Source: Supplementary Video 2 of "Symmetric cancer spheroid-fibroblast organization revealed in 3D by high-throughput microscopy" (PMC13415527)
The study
The authors grow cancer cells as one spheroid per well in round-bottom, ultra-low attachment 96-well plates, add mouse 3T3 fibroblasts, and film the co-cultures in an incubator with a high-throughput wide-field microscope. A Tetrapod phase mask in the objective encodes depth in the image.

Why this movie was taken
It is a time-lapse example of one spheroid with many added fibroblasts. Grey is bright-field, showing the spheroid and other cells; green is the fluorescence of the fibroblasts. The spheroid's cancer cells carry no green label. With the phase mask, green objects away from the focal plane look blurred, stretched or doubled, so their shape partly reflects depth. The cancer line is not stated for this movie (the paper mainly uses human FaDu, also mouse SK-136); no drug is mentioned. Single panel; the printed clock runs from 1 to 73 h, over 73 frames, so about 1 h apart. White boxes are author annotations. Scale bar 200 µm.

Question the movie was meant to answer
Where do the fibroblasts go relative to the spheroid over time, and how are they arranged on it?

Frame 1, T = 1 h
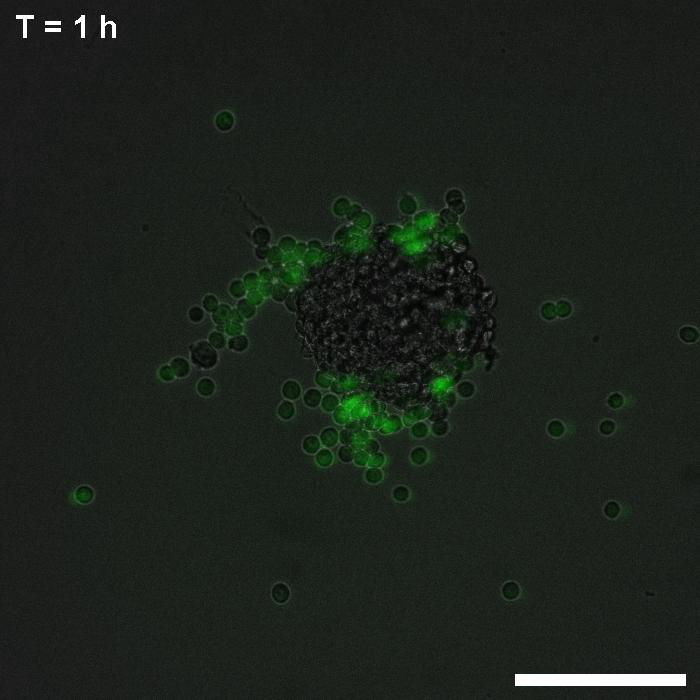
This system is a minimal tumour-stroma model: a ball of unlabelled cancer cells, held together by cell-cell adhesion, to which fluorescent 3T3 fibroblasts have been added. The ultra-low attachment well offers almost nothing to grip, so the fibroblasts can hold on only to each other, to the cancer cells or to matrix those cells have deposited. In other systems, fibroblasts deprived of a substrate aggregate through cadherins, chiefly N-cadherin, and use integrins and actomyosin to spread and pull once they find a surface. The movie asks whether they join the spheroid, and whether they coat it, sink in or gather in patches.

At 1 h the fibroblasts have settled but barely engaged. Nearly all are still smooth spheres about 20 µm across, the shape of recently detached cells with no adhesions to spread on. Many sit in loose chains and clumps along one flank and two opposite edges of the roughly 230 µm spheroid, while others lie alone well away from it. The rounded well floor probably funnelled them inward, so this closeness need not mean attraction. The brightest patches, at the spheroid edge, probably are several fibroblasts stacked in depth. The spheroid itself is already compact, with individual cancer cells bulging at its rim.

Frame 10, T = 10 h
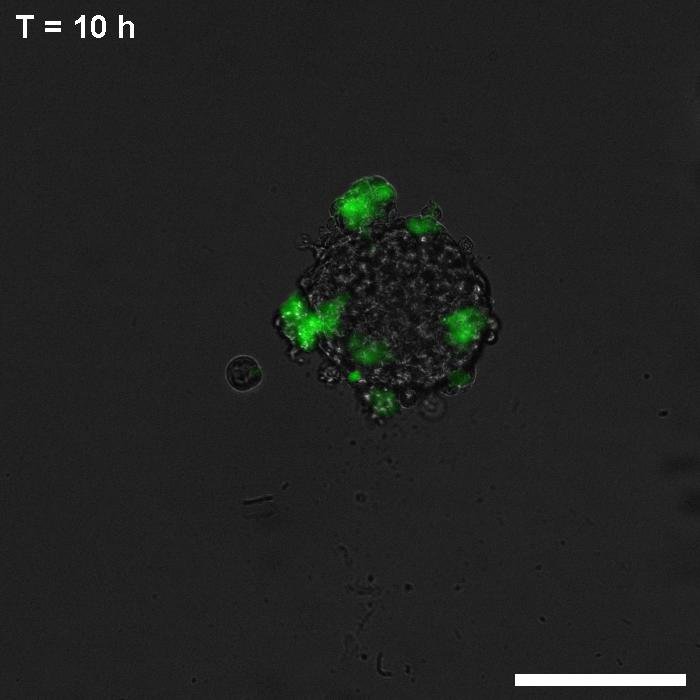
The fibroblasts have joined the spheroid as separate clumps rather than as a coat. By 3 h the loose chains had collapsed into a few bright clusters on its rim, and most lone cells had left the view. With little to crawl on, stragglers probably rolled or drifted in, though some may have been carried away. The quick clumping fits fibroblasts binding each other and contracting, probably through cadherins and actomyosin.

From 3 to 10 h the clusters moved clockwise together, by very roughly 45 to 70°, keeping their order. The whole spheroid therefore probably turned, carrying them as passengers; whether cell traction or fluid motion turned it is unclear. Meanwhile its angular outline became rounder. One clump still bulges outward as a smooth-edged knob, whereas another now extends over the spheroid's face, suggesting fibroblasts spreading on cancer cells. This projection cannot distinguish surface spreading from invasion. A large, round, mostly unlabelled body nearby remains unattached.

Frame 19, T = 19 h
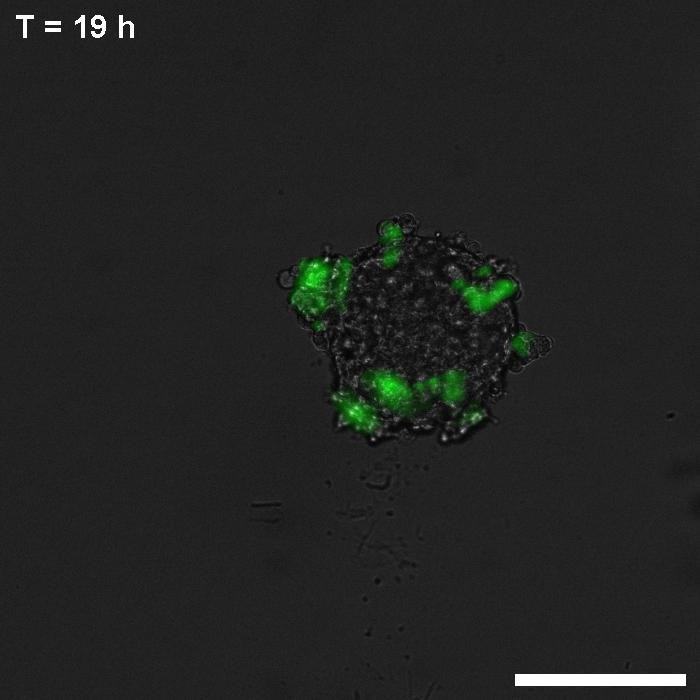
The fibroblast clumps are changing from beads on the rim into patches that hug the spheroid. The knob that bulged on a smooth neck now sits on a broad, ragged base, as expected if its cells are trading contacts with each other for contacts with cancer cells or matrix. Another cluster separates by 17 h into a rim part and a part over the face; by 19 h a faint bridge of signal links the latter to the neighbouring patch, and a third cluster has elongated and branched. Much of the spheroid remains bare. Whether any fibroblast has entered it cannot be told here. The outline is angular again, with flattened flanks between clumps, perhaps because fibroblasts are pulling.

Between 10 and 11 h the spheroid turned back counterclockwise by roughly 25 to 40°, then stayed nearly steady. This abrupt reversal makes fluid motion or a disturbance likelier than sustained cell-driven rotation. The unattached body roughened by 13 h. At 14 h it is gone from its place and a body of similar size and texture sits on the nearest flank, where a group of small cells remains, so it probably docked there and spread or broke up.

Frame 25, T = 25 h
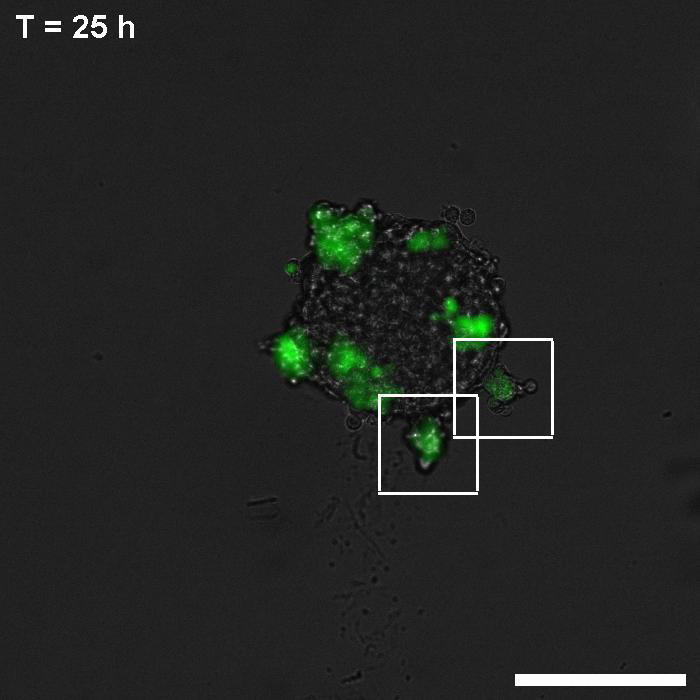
Two fibroblast-containing clumps now stand off the spheroid, so the clumps' fates diverge and hugging the spheroid, as I described at 19 h, is not a general trend. One, nearly flush with the lower rim at 19 h, is a compact knob by 21 to 22 h. It lies 20 to 25 µm farther from the spheroid's centre and meets the rim across a very narrow junction, if at all. Its visible fluorescence roughly triples in extent from 19 to 21 h, too fast for division, so it has partly turned into profile or focus. Its boxed neighbour, dimmer and rich in unlabelled round cells, swings out by 22 to 23 h but is closer again at 25 h. Such mobile attachment fits clumps whose own cohesion outcompetes their hold on the cancer cells, though local cell shedding or tilt could contribute.

Elsewhere fibroblasts stay engaged: the large knob covers more of the spheroid's face, while the branched patch gathers into a brighter, compact one by 23 to 25 h. The bridged patches separate, then meet again, so such links are labile. The whole assembly turns roughly 30° clockwise, mostly by 22 h, carrying the clumps in unchanged order.

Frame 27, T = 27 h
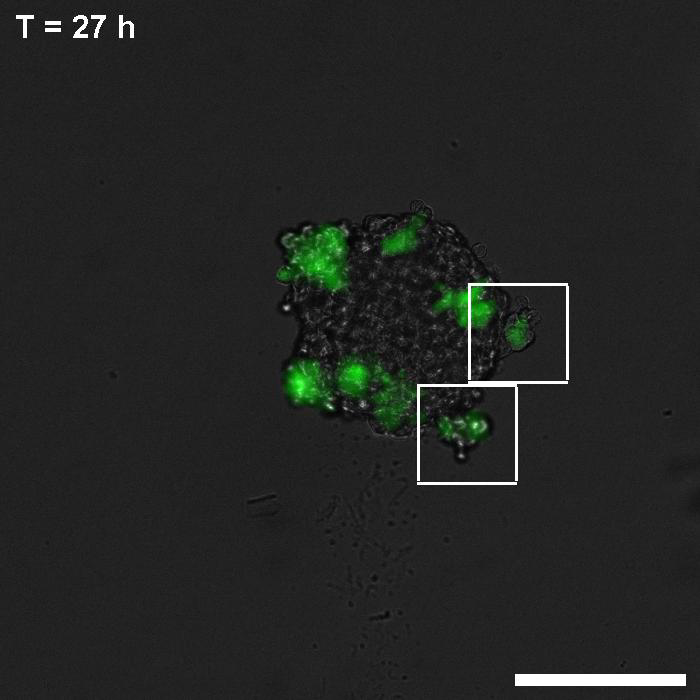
Neither displaced clump has come free, and one begins to close on its nearest spheroid-bound neighbour. The whole assembly turns back counterclockwise by roughly 15 to 20°, mostly after 26 h, with clump order unchanged, and both clumps follow, so what tethers them can transmit motion. The clump beside the bright face patch turns about 12° farther than the large knob and ends about 15 µm nearer that patch. It is therefore also shifting along the rim, probably through traction on cancer cells or on fibroblasts there, although tilt could foreshorten the gap. The lower boxed clump, compact at 26 h, broadens by 27 h into two fluorescent lobes with unlabelled cells between it and the spheroid, without clearly approaching its neighbouring patch.

On the face, the fibroblasts keep rearranging. The bright patch reaches out in arms at 26 h and partly regathers by 27 h, probably through actomyosin-driven extension and retraction on cancer cells. The flank between the large knob and the next clump becomes concave, perhaps because fibroblasts at its corners pull on the tissue; contraction by the cancer cells themselves is an alternative.

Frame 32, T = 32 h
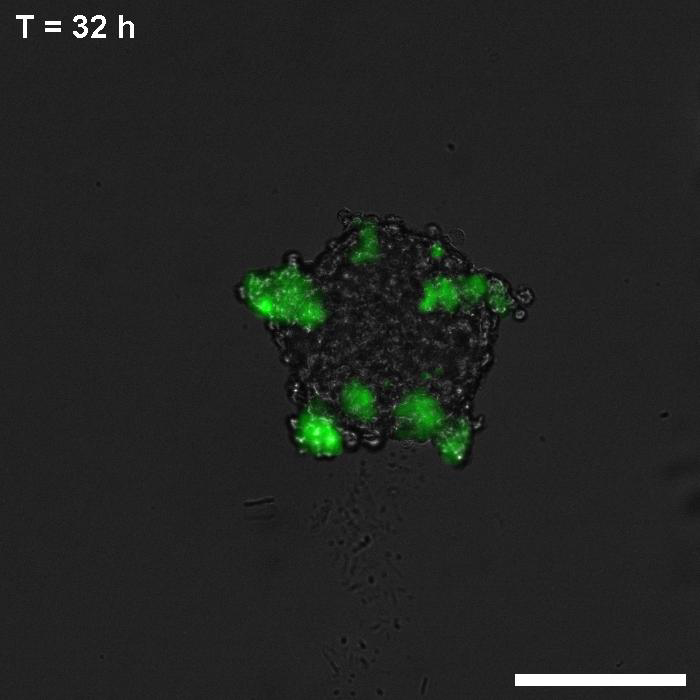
The fibroblasts are reconnecting both displaced clumps to the spheroid, so standing off the rim, as I described at 25 h, was reversible rather than a step toward shedding. Near one clump, the face patch splits and sends an arm outward by 29 h. At 30 h a nearly continuous fibroblast bridge spans the rim, whose edge is drawn to a point; a gap reopens at 31 h, and by 32 h the clump is nearly flush. The lower clump closes from about 90 to 55 µm from the centre of its neighbouring patch and joins it by 30 h. Probably fibroblasts bind across the gap through cadherins and then contract, although overlap in depth could exaggerate continuity.

Rotation alone cannot explain this: most clumps turn roughly 20 to 25° counterclockwise, mainly after 29 h, whereas the lower clump shifts slightly the other way, closing on its neighbour. The spheroid is now nearly pentagonal, with fibroblasts at most corners and straight or concave flanks between them. That supports fibroblast pulling, though cancer-cell tension remains possible. Large areas of the face are still bare.

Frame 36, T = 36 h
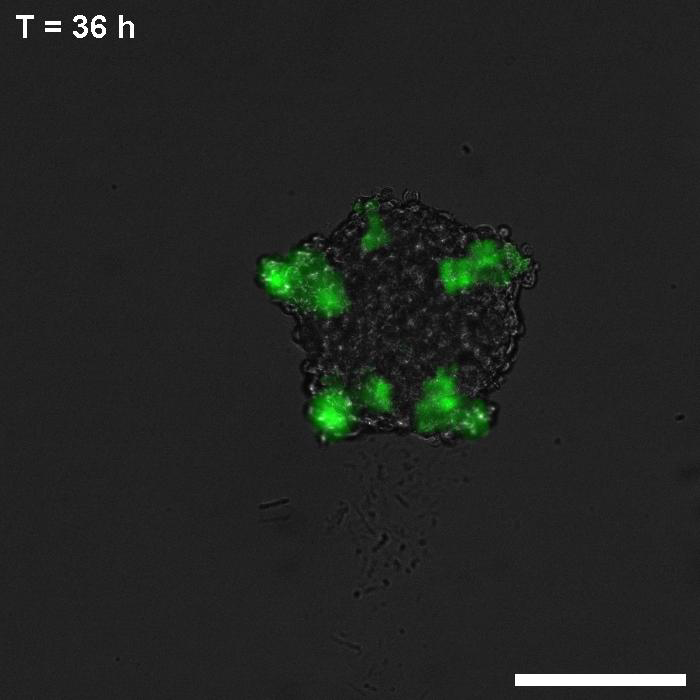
The fibroblasts are consolidating their hold: both formerly displaced clumps are now corners of the spheroid rather than appendages, which extends the recovery I described at 32 h. The lower clump loses its notch by 33 to 34 h and stays flush, although its link to the neighbouring patch thins at 35 h and thickens again at 36 h. At the other, protruding round unlabelled cells become packed against the rim by 36 h, and a small fluorescent satellite nearby no longer stands apart. On the upper rim, the fibroblast patch narrows and reaches the edge by 34 h, and small cells standing off there lie closer by 36 h. Probably fibroblast contacts reel these cells in, though the cells may also adhere and compact themselves.

The lower rim between two fibroblast corners changes from beaded to smooth and nearly straight by 34 h, consistent with tension along it, though cancer-cell compaction would look similar. With almost no net rotation, the pentagon persists. Fibroblast signal has roughly doubled in extent since 10 h and now covers about a quarter of the projected spheroid, up from under a fifth. Division, spreading or a brightening reporter could each contribute, yet the fibroblasts remain patchy rather than forming a coat.

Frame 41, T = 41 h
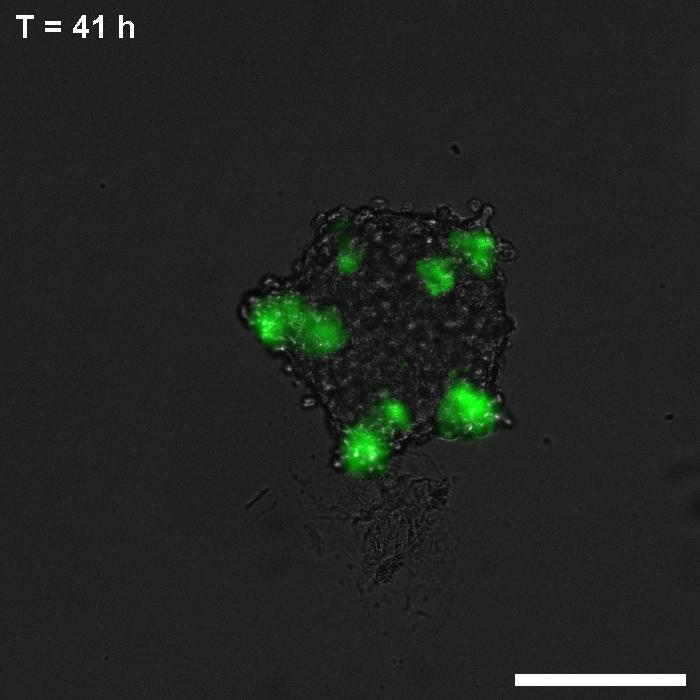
The fibroblasts keep remodelling within their patches instead of spreading into a coat. In the pair nearest the lower rim, the outer lobe separates and juts out by 38 to 39 h, then merges with the face patch by 40 h into one compact, brighter mass. Probably cadherin-bound fibroblasts contract together, though stacking in depth also brightens the patch. The opposite happens on the upper side: one patch divides by 41 h into face and rim parts, and another loses most of its link to the edge.

Round unlabelled cells again stand off several rims, so the packing I described at 36 h was not lasting; they could be loosely attached or dying cancer cells.

After 40 h the assembly turns counterclockwise by roughly 10 to 25°, unevenly between patches, so some deformation or tilt accompanies rotation. The lower rim becomes concave between two fibroblast corners, consistent with pulling. An unidentified sheet of material approaches from 38 h and meets the spheroid by 41 h, perhaps carried by fluid.

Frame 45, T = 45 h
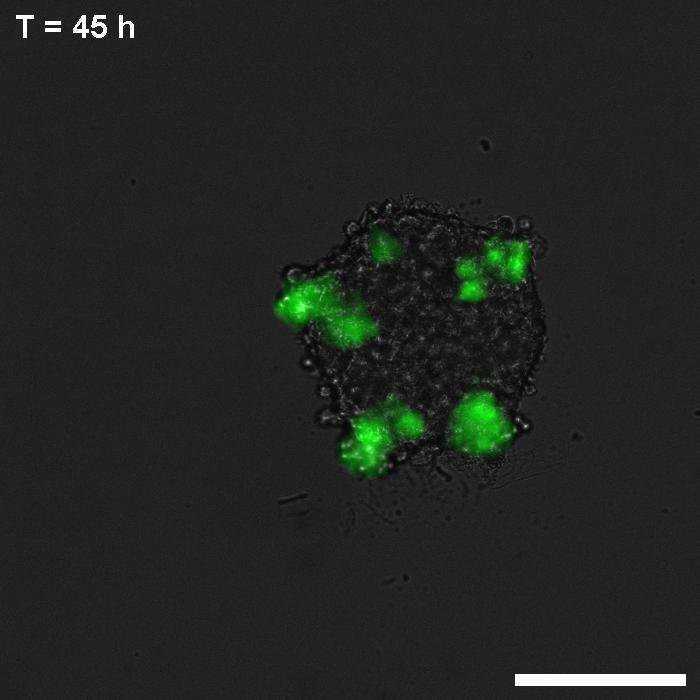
The fibroblasts keep reshaping each patch, but they neither change neighbours nor close into a coat. On the upper side, the face and rim patches break into smaller lobes by 45 h, some nearly touching across the former gap. The dim neighbouring patch loses its faint rim part after 43 h, and its remaining signal gathers on the face. In contrast, the large lower patch rounds into a smooth mound by 44 to 45 h. Probably cell-cell cohesion and actomyosin contraction dominate there while contacts loosen in the lobed patches, although changing depth could alter both outlines.

The assembly turns roughly 10° clockwise, mostly before 42 h, reversing part of the previous rotation. Meanwhile the unidentified sheet collapses toward the lower rim, largely by 43 h, and its remnant stays beside the mound. Debris nearby barely shares this inward movement, which makes simple bulk flow less likely. Adherent cells may be reeling the sheet in, though it could also be folding or sliding beneath the spheroid.

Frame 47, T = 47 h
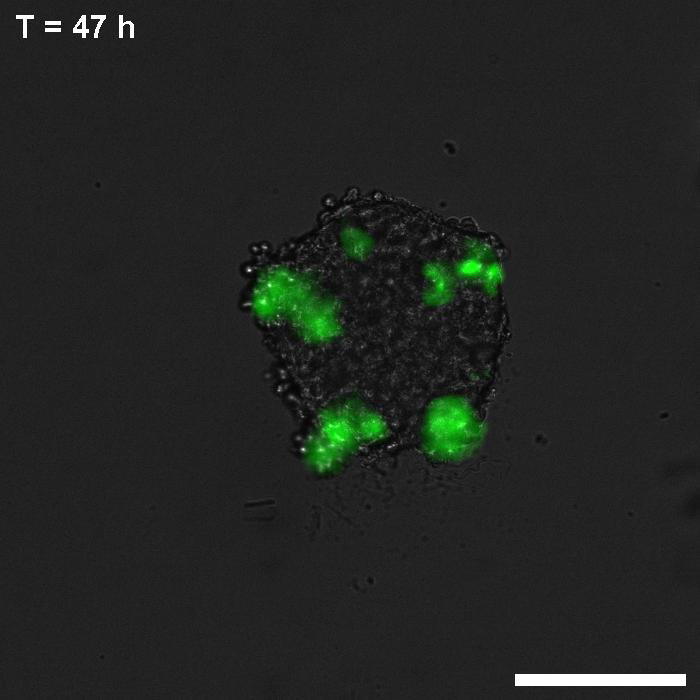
The fibroblasts regather within patches that had loosened, so the lobing I described at 45 h was partly reversible. On the upper side, two separate lobes on the face join into one crescent by 46 h and stay joined, while the rim part concentrates into brighter foci; a narrow gap still separates the two. The rapid rearrangement fits fibroblasts renewing contacts and contracting through actomyosin, though cells moving in depth could also brighten the foci.

The large knob at the opposite corner becomes less prominent. Its signal now forms a broader, more continuous band toward the face, with round unlabelled cells fringing its outer edge. Its fibroblasts have probably drawn closer to the spheroid, although a slight tilt could produce the same view. The lower mound remains compact, and large areas are still bare.

The spheroid turns only slightly, roughly 5° clockwise. Its larger apparent displacement is shared by surrounding debris, so it is not evidence of migration.

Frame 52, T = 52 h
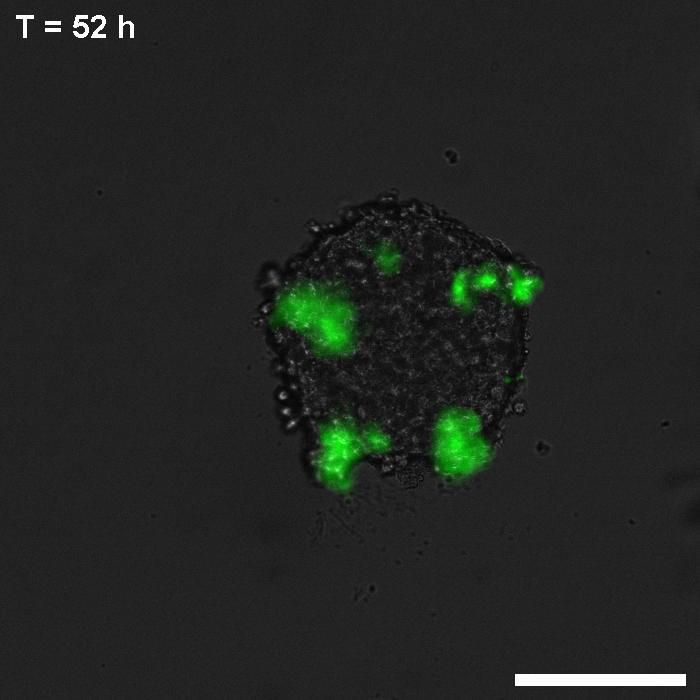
The fibroblasts again loosen within their patches while staying at the same corners, so the compaction I described at 45 to 47 h was transient. The smooth lower mound becomes uneven by 51 h and is elongated and waisted by 52 h. In the neighbouring patch, one lobe separates by 51 h and rejoins by a thin link at 52 h. The upper-side patch links across its gap at 49 h, splits into three foci by 51 h, then regains only the connection on the face as its rim part juts outward. Probably cadherin contacts break and re-form as actomyosin pulls on them, although movement in depth could alter these outlines.

Large, pale, rounded unlabelled bodies swell out beside that rim patch from 48 to 50 h and are gone from there by 52 h. They resemble blebbing or dying cells, but their fate is unclear. Net rotation is only about 5° clockwise. The pentagon softens clearly by 52 h as the flanks between patches bow outward, although fibroblasts still hold the corners. The growing cancer-cell mass may be rounding itself, or tension between the corners may be easing.

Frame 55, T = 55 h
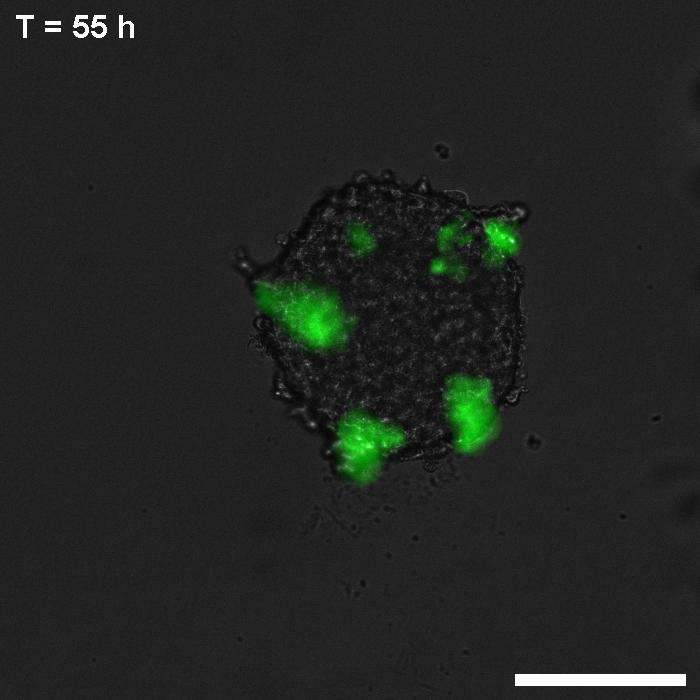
The fibroblasts still turn over their contacts within fixed corner patches, and the patches now diverge. On the upper side, a band joins the face and rim parts at 53 h. It then breaks: the rim part rounds into a bright knot at 54 h, and by 55 h the face part is split into dim lobes. Probably cells at the rim contract together while those on the face spread or shift in depth. By contrast, the side lobe of the lower patch merges broadly with its main mass, and the neighbouring mound loses its waist, so the loosening I described at 52 h partly reverses there.

The large knob tapers to a point at its corner as its signal concentrates on the face. Beside it and the rim knot, unlabelled cells project as short stalks by 55 h, perhaps cells being squeezed out or shed. A tiny fluorescent source on the bare flank, perhaps a thin process or fragment, is lost by 55 h. The assembly turns roughly 10 to 15° counterclockwise, in unchanged order.

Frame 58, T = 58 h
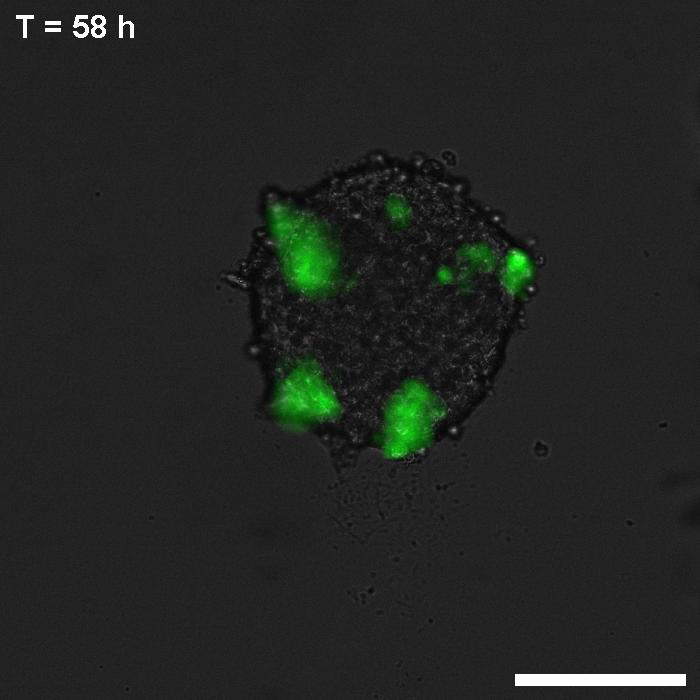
The whole spheroid slides out and back while its fibroblast patches hold their order. Relative to debris that stays put, it moves roughly 45 µm after 56 h and nearly 60 µm in the opposite direction after 57 h, when it also makes most of a 25 to 30° clockwise turn. Near-exact reversal within an hour suggests rocking on the curved floor, fluid motion or a disturbance more than crawling. An unlabelled flap between the two lower patches moves with the spheroid, so it is probably attached, whereas most loose debris is not.

Beside the bright rim knot, the stalk of unlabelled cells shortens into a ball by 56 h and is nearly flush by 58 h; these cells were probably reeled in or re-adhered, although some could have detached between frames. The stalk at the large knob's tip is gone by 57 h, but another stands on the flank below the knob at 57 and 58 h, so shedding or squeezing out, as I suggested at 55 h, remains possible. The pointed side lobe of one lower patch blunts by 57 h as the patch becomes compact, consistent with cohesion and contraction. On the face, a small focus stands apart at 57 h and lies near its neighbour again at 58 h, with no bridge to the rim.

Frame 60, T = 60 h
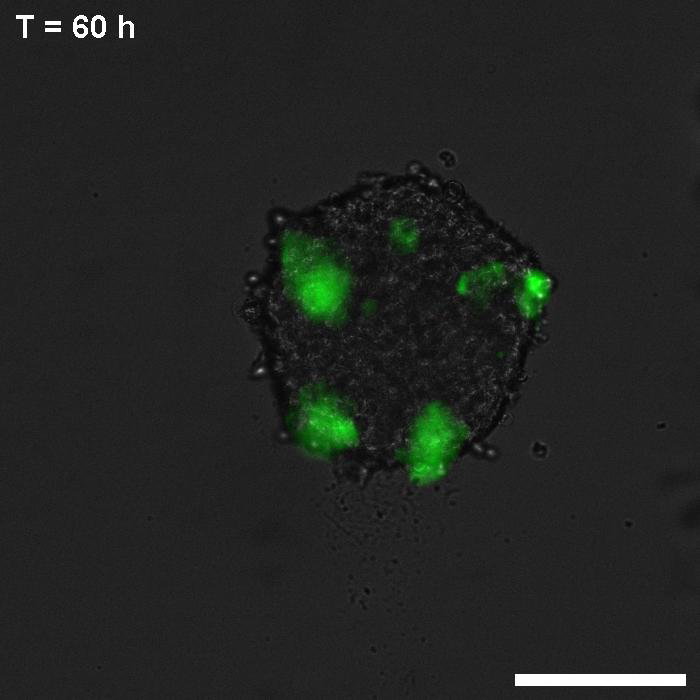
The fibroblasts on the upper face briefly reconnect to the rim and then let go. At 59 h the separate lobes merge into one arched band reaching the bright rim knot, but by 60 h the gap is back and the knot has split into two foci. An extension and retraction this quick fits weak cadherin contacts failing under actomyosin tension, though cells shifting in depth could also do it. The large knob's signal withdraws from its corner and concentrates on the face, with a faint small spot apart from it.

Short stalks of unlabelled cells still protrude from the rim, one now beside a lower patch. With almost no rotation, the whole spheroid slides roughly 33 µm after 59 h while surrounding debris stays put, leaving behind a round cell near its rim. This partly undoes the slide of 57 to 58 h, so the motion still has no lasting direction. Settling on the curved floor or fluid motion explains that more easily than sustained cell traction.

